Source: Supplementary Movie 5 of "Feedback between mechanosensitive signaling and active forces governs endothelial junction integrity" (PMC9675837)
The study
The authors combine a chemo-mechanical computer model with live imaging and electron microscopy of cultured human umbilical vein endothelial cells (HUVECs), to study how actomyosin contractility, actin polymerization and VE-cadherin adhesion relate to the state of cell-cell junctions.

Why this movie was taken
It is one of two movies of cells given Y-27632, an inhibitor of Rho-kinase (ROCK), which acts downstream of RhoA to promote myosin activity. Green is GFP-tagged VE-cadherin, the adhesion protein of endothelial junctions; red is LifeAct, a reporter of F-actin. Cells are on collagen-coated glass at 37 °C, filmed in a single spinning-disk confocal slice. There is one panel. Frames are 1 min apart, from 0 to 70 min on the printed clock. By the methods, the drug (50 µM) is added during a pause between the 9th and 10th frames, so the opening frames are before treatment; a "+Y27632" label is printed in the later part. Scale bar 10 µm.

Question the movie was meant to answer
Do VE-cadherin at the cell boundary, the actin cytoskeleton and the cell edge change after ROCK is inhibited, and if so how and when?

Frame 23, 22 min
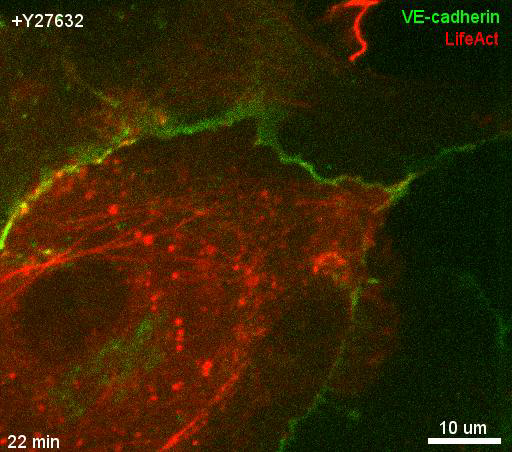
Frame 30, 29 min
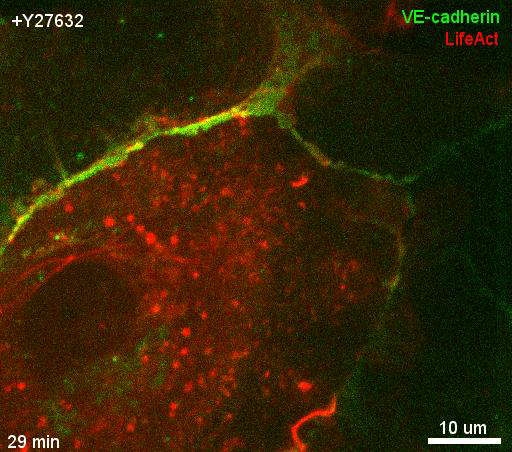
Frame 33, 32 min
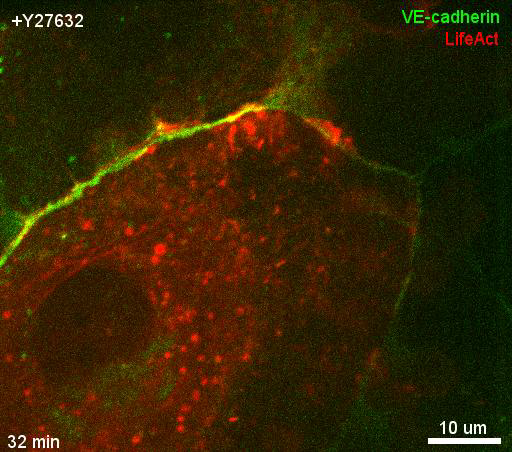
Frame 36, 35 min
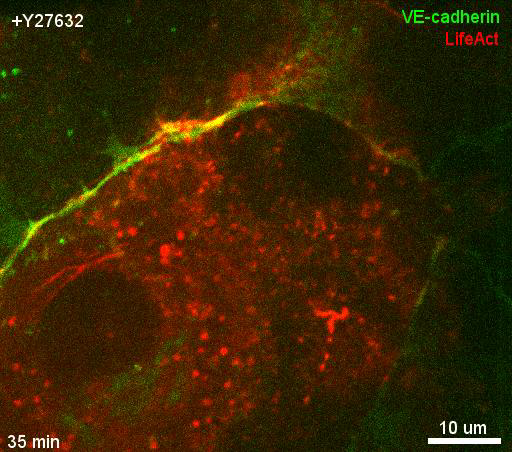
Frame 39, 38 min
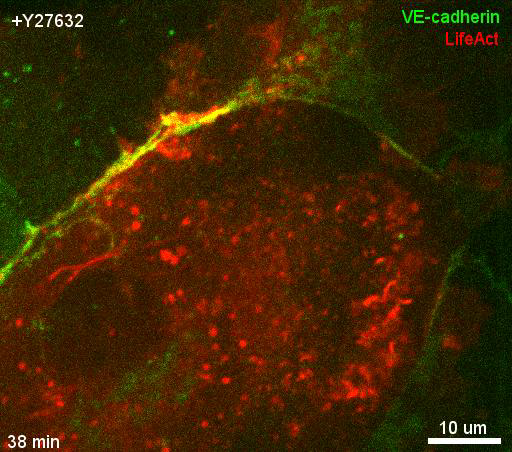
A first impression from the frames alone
A neighbour-neighbour border goes through its own widen, ladder and collapse cycle. VE-cadherin on this border widens into a sheet by about 44 min, becomes a ladder of strands with openings at about 46-56 min, then narrows to one strand above a dense triangle by 64-70 min. The border lies largely between cells other than the bright central cell, so the remodelling is not peculiar to one cell. In other endothelial work, openings in reticular junctions mark overlapping membrane. Here the openings could precede zippering, local de-adhesion or uptake.

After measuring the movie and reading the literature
Neighbouring cells' adhesion patch spreads, opens, then gathers
In one filmed field treated with a Rho-kinase blocker, the patch of adhesion protein between two neighbouring blood-vessel cells widened, was riddled with openings, narrowed, widened once more behind an actin-rich protrusion, and narrowed to a strand, which fits a junction-renewal cycle already described by others.

What cannot be tested comes first: there is no membrane label, z-stack, uptake assay or matched vehicle corner, and this is one border in one field. The movie can show what VE-cadherin did, not why.

The border between the two upper neighbours does widen, develop openings and narrow. Its neck reaches 10.7 um at 46 min, shrinks to 4.2 um at 54 min, widens to 8.7 um at 56 min and ends as a 1.3 um strand. The second widening was missed by the first reader; it follows an actin burst beside the corner. The openings are real: they cover 12-19% of the patch from 37 to 54 min, against at most 0.1% in simulated flat patches. They begin before the patch is widest, yet their relative maximum, at 50 min, lies inside the first reader's ladder period. My earlier statement that they peaked at 38 min depended on a fixed threshold. A second ladder is not shown.

Narrowing includes gathering, because signal per area rises as area falls in 3 of 3 patches measured: this one, the other Y-27632 movie and an untreated movie. It is therefore not peculiar to the drug. Loss is not excluded. From 49 to 54 min this patch lost 9% of its signal, or 21% when the new sheet's side is left out, and 41% by the end. Untreated Movie 1 lost about half, and Movie 4 fluctuated too much to show conservation. Uptake, flow along the border, bleaching or leaving the plane could each contribute.

The patch lies between two LifeAct-marked edges, which suggests overlapping cells. The edges match closely in frames 49-55 but not in frames 34-46, so overlap remains an inference.

The source paper reports more protrusion and lower mean cadherin with Y-27632, but measures another border; Fig. 5g shows this corner unmarked, and Fig. 6b only simulates a corner. Others have described the cycle: a protrusion over a neighbour creates a VE-cadherin plaque, retracts, and the plaque clusters into the junction. Y-27632 is known to increase these protrusions and plaques in the same cells, and oscillating junctional lamellipodia are known in zebrafish. I score the finding as a good example of known behaviour, with only the fine timing at one corner left over.

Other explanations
Loss of VE-cadherin (uptake, shedding, lateral flow along the border, leaving the plane or box, bleaching) as a contributor after frame 50: about 60%, can coexist with the best explanation; as the main cause of the first narrowing: about 15%, because mean signal rises.
Local de-adhesion or true gaps in openings: about 15%. LifeAct in openings is above the upper-left neighbour (about 50-88 versus 31-56), so cell material is present, but a gap in one layer is possible. LifeAct is lower in openings than in strands and red-green fine structure correlates positively (0.22-0.56), so actin filling the openings is not supported.
Focus or height change of one unchanged overlap: about 8%; edges move and an actin burst precedes the second sheet, but no z-stack.
Display, exposure or noise alone: under 3% (39 sham).
Zippering: not separable from gathering.

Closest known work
Nearest: PMC13137838 (opened by keyword): HUVEC with 10 uM Y-27632 lose stress fibres, form more JAIL and VE-cadherin plaques at some segments, and dense linear VE-cadherin at others. Same cell and drug; the passages read do not follow one border through openings and two widenings.
PMC7815704 (opened): JAIL overlap the neighbour, VE-cadherin forms a plaque only there, JAIL retract, plaque molecules cluster and join the junction. Same sequence; JAIL are 1-5 um there and the patch here is up to about 10 um.
PMC6119192 (opened): oscillating junction-based lamellipodia in zebrafish, median 6 min, old junction merging with new.
PMC5738342, PMC12454053: abstracts only. The reticular-junction/PECAM-1 paper was searched and not found.
Left as new: only the minute-by-minute detail at one corner (openings before greatest width; a second widening).

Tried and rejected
Late rows of the first segmentation: background invaded by a lamellipodium after frame 52. Noise-corrected texture: extrapolated beyond calibration, returned zeros at the front. Opening fraction by fixed threshold: biased by dim signal (0.39 at frame 19, where there is little patch); replaced by a check. My earlier claim that the first collapse conserves VE-cadherin: withdrawn, because the box took in the new sheet, frame 47 is below the peak at frame 50, and the neck signal per row fell 3383 to 2217 between frames 47 and 55. Openings filled with actin: not supported.

